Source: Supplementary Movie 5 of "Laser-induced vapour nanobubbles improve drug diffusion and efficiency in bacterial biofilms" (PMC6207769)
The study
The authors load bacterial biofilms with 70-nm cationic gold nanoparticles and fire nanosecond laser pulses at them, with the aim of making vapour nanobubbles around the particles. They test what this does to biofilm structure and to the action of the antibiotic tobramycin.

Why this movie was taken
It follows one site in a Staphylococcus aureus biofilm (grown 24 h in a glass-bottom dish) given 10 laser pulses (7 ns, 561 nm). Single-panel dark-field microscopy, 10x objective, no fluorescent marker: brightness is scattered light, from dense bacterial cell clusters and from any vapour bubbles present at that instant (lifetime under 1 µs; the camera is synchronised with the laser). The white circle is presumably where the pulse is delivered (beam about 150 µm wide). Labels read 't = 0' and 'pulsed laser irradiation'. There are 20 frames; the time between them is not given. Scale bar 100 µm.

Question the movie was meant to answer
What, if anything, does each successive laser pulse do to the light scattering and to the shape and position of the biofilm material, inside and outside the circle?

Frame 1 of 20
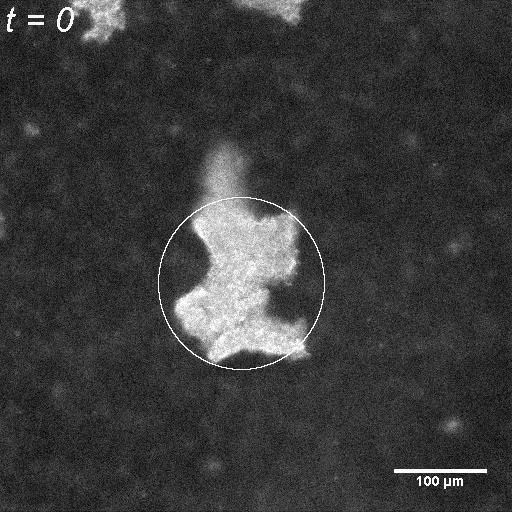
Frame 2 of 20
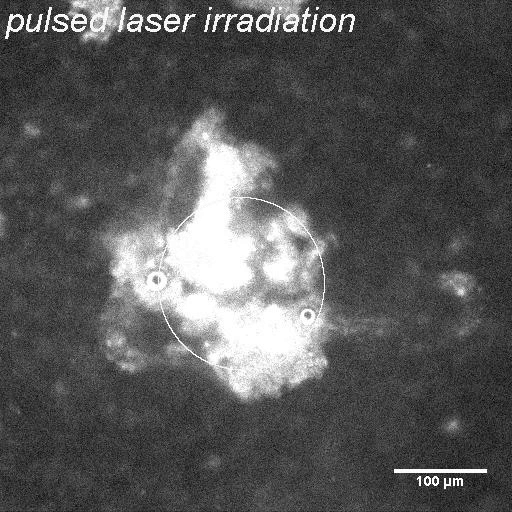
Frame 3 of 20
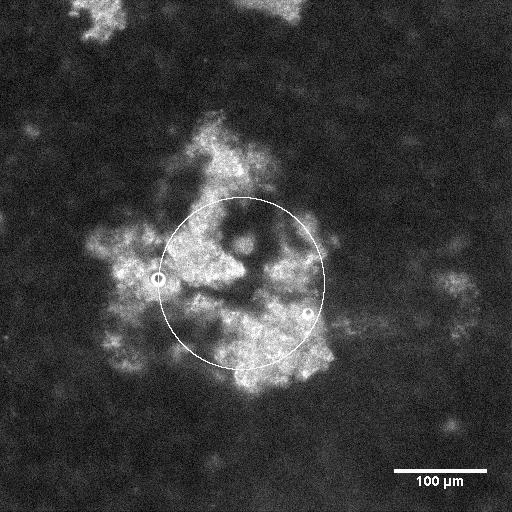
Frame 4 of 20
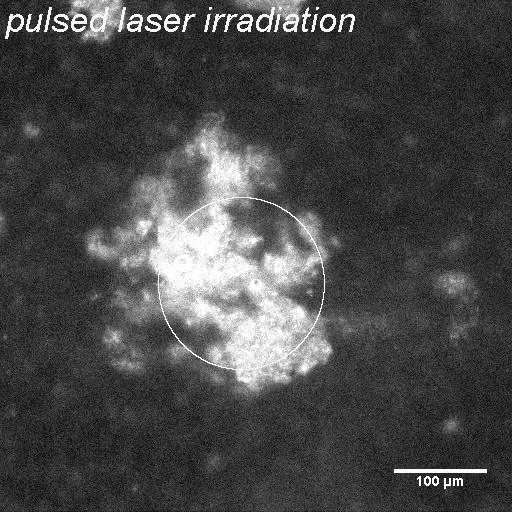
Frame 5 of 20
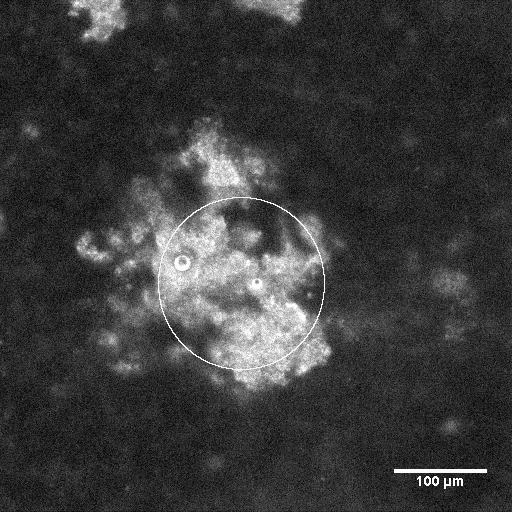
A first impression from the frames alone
The flash lights the already displaced biofilm, with no ghost of the pre-pulse shape. Seen: in frame 2 the saturated areas match the torn layout of frame 3. The upper right part of the circle, which was solid sheet in frame 1, is already a dim gap. In frame 6 the lower block flashes in its new place, about 45 µm from its frame 5 place, and stays there in frame 7. In frame 20 the block is also already shifted. Established: a sub-microsecond vapour bubble forms where the gold was at the pulse, so its light should trace the old geometry. Moving tens of µm within 1 µs would need tens of m/s. Inference: much of the extra light may come from a longer-lived scatterer (small gas bubbles, or loosened and lifted cells) after the motion. Alternatively, an unshown pulse or drift moved the material before the labelled image. This weakens the notes' reading of the flash as mainly sub-microsecond vapour.

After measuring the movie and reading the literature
First laser flash still shows the old shape
Laser-labelled pictures usually show bacterial clumps already in their moved positions, but at this site the first flash also fills the area the intact clump had occupied, so the claim that no trace of the old shape remains fails for that pulse, although a second movie did not confirm such a trace.

The reader made two claims about the laser-labelled frames: that they already show the biofilm in its new place, and that nothing of the old shape is left. The first holds for most pulses. The second is wrong for the first pulse, its leading example.

Limits first. No timing record is available, pulse 10 has no after-frame, and the old-shape light was not confirmed in the second movie.

New layout. In 8 of 9 testable pulses the flash matches the after-frame better than the before-frame; pulse 4 does not. Material that arrived outside the circle is already bright in frame 2, reading 50, 175 and 150 through frames 1 to 3. At the third pulse the lower block is within one pixel of its final place, having moved about 34 µm, not 45; drift is excluded. Movie 4 agrees in 8 of 9 pulses outside the circle and 7 of 9 inside.

Old layout. Area that was sheet in frame 1 and is empty in frame 3 reads 202 in the first flash, as bright as the intact sheet; never-occupied pixels read 114. Compared at equal distance from the centre, the excess is 76 grey levels, and none of 69 rotated or mirrored shapes reaches it. Brightness steps at the old edge. The supposed gap has median 192; it looks dim only beside saturated areas. This meets the reader's refutation test, though on compressed rather than raw frames. It is 1 of 5 testable pulses: pulses 2 to 4 show nothing beyond chance, and pulse 8 is doubtful. At pulse 3 the test could exclude only a ghost about as large as pulse 1's. In Movie 4, 0 of 9 pulses pass, including the first.

Meaning. A camera synchronised with a laser need not have a sub-microsecond shutter. I infer a longer exposure, so the moved material needs no extreme speed. The reader's suspicion of longer-lived scatterers is partly right: both ring bubbles arrowed as nanobubbles in Fig. 4 are still present in the next frame, about 2 s later by its caption. What produced the first-pulse light is untested. Gold-borne vapour in the unmoved sheet, lifted fragments or shutter jitter all remain open, and fine texture could not decide.

Novelty is low. The authors state that clusters deform during bubble formation, show what appear to be these frames in Fig. 4, and note micron-sized bubbles. The old-shape light is unreported in what I read, but rests on one pulse at one site.

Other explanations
1. Plain double exposure (shutter opens before the pulse). For: gives an old-outline signal on pulse 1. Against: at constant timing pulse 3 should show an excess of similar fraction, but it shows -4. This excludes only a ghost about as large as pulse 1's (pulse 3 placebos reach 51); jittered timing or a small fraction remains possible, and outside the circle 0.15-0.16 is left at pulses 2 and 3. About 25%.
2. Torn or lifted sheet and gas bubbles still over the old footprint, cleared before the next frame. For: frame 2 is lumpy there and fine texture does not match the unmoved sheet (zero-shift r 0.09; best shift 0.24, within placebo peaks up to 0.32). Against: brightness follows the old edge. About 35%.
3. Glare alone. Against: radius-matched excess of 76 beats all 69 placebos, with a step at the old edge. About 5%.
4. Unshown pulse or movement before the labelled frame. Cannot be excluded, as no frames exist between; old-shape light on pulse 1 argues against it there. About 10-15%.
5. Stage drift: excluded by the reference cluster.
Rivals 1-3 concern the old-shape light; rivals 4 and 5 the moved layout.

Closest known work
Nearest is the source, PMC6207769 (passages opened): same data; reports deformation in the pulse frame and micron-sized bubbles. Left over: the split of the first flash into old-shape and new-shape light.
PMC6571820 (passages opened): same camera and synchronisation with graphene quantum dots; before/during/after dark-field stills and deformation; no analysis of where the flash lies found.
PMC11649781 (passages opened): nanosecond pulses on gold colloids leave gas nanobubbles detectable at 10 ms, supporting long-lived scatterers; no biofilm.
PMC9000872 (passages opened): gold-nanorod nanobubble cycles of 55 and 21 ns, microbubble cycle 111 µs; no biofilm.
PMC8940933 (not opened, abstract only): laser cavitation and biofilm removal with high-speed imaging; different geometry.

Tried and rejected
- First regressions suggested old-shape light on most pulses; rotation placebos left only pulse 1 clear here.
- First placebo run gave NaN values and a failed circle fit; redone in a check.
- Movie 4's first pulse as a repeat of the ghost: raw excess present, rejected by radius-matched placebos (24 of 69 reach it).
- Movie 4 frame 16: partial correlation beats placebos (0.62), but a large persistent bubble sits in frames 15-17, and the radius-matched test does not pass (11 of 69).
- Pulse 8 here: passes narrowly (7.6 against 6.6) on 82 px; not relied on. About 14 pulses were tested, so one chance pass is plausible.
- Fine-texture matching in the vacated area: not significant.
- Forward tracking of the frame 5 block failed (NCC up to 0.34); the backward match was used.
- Ring template matching was weak (NCC 0.33 and 0.58); a ring-shaped detector then found both rings in frames 2 and 3.

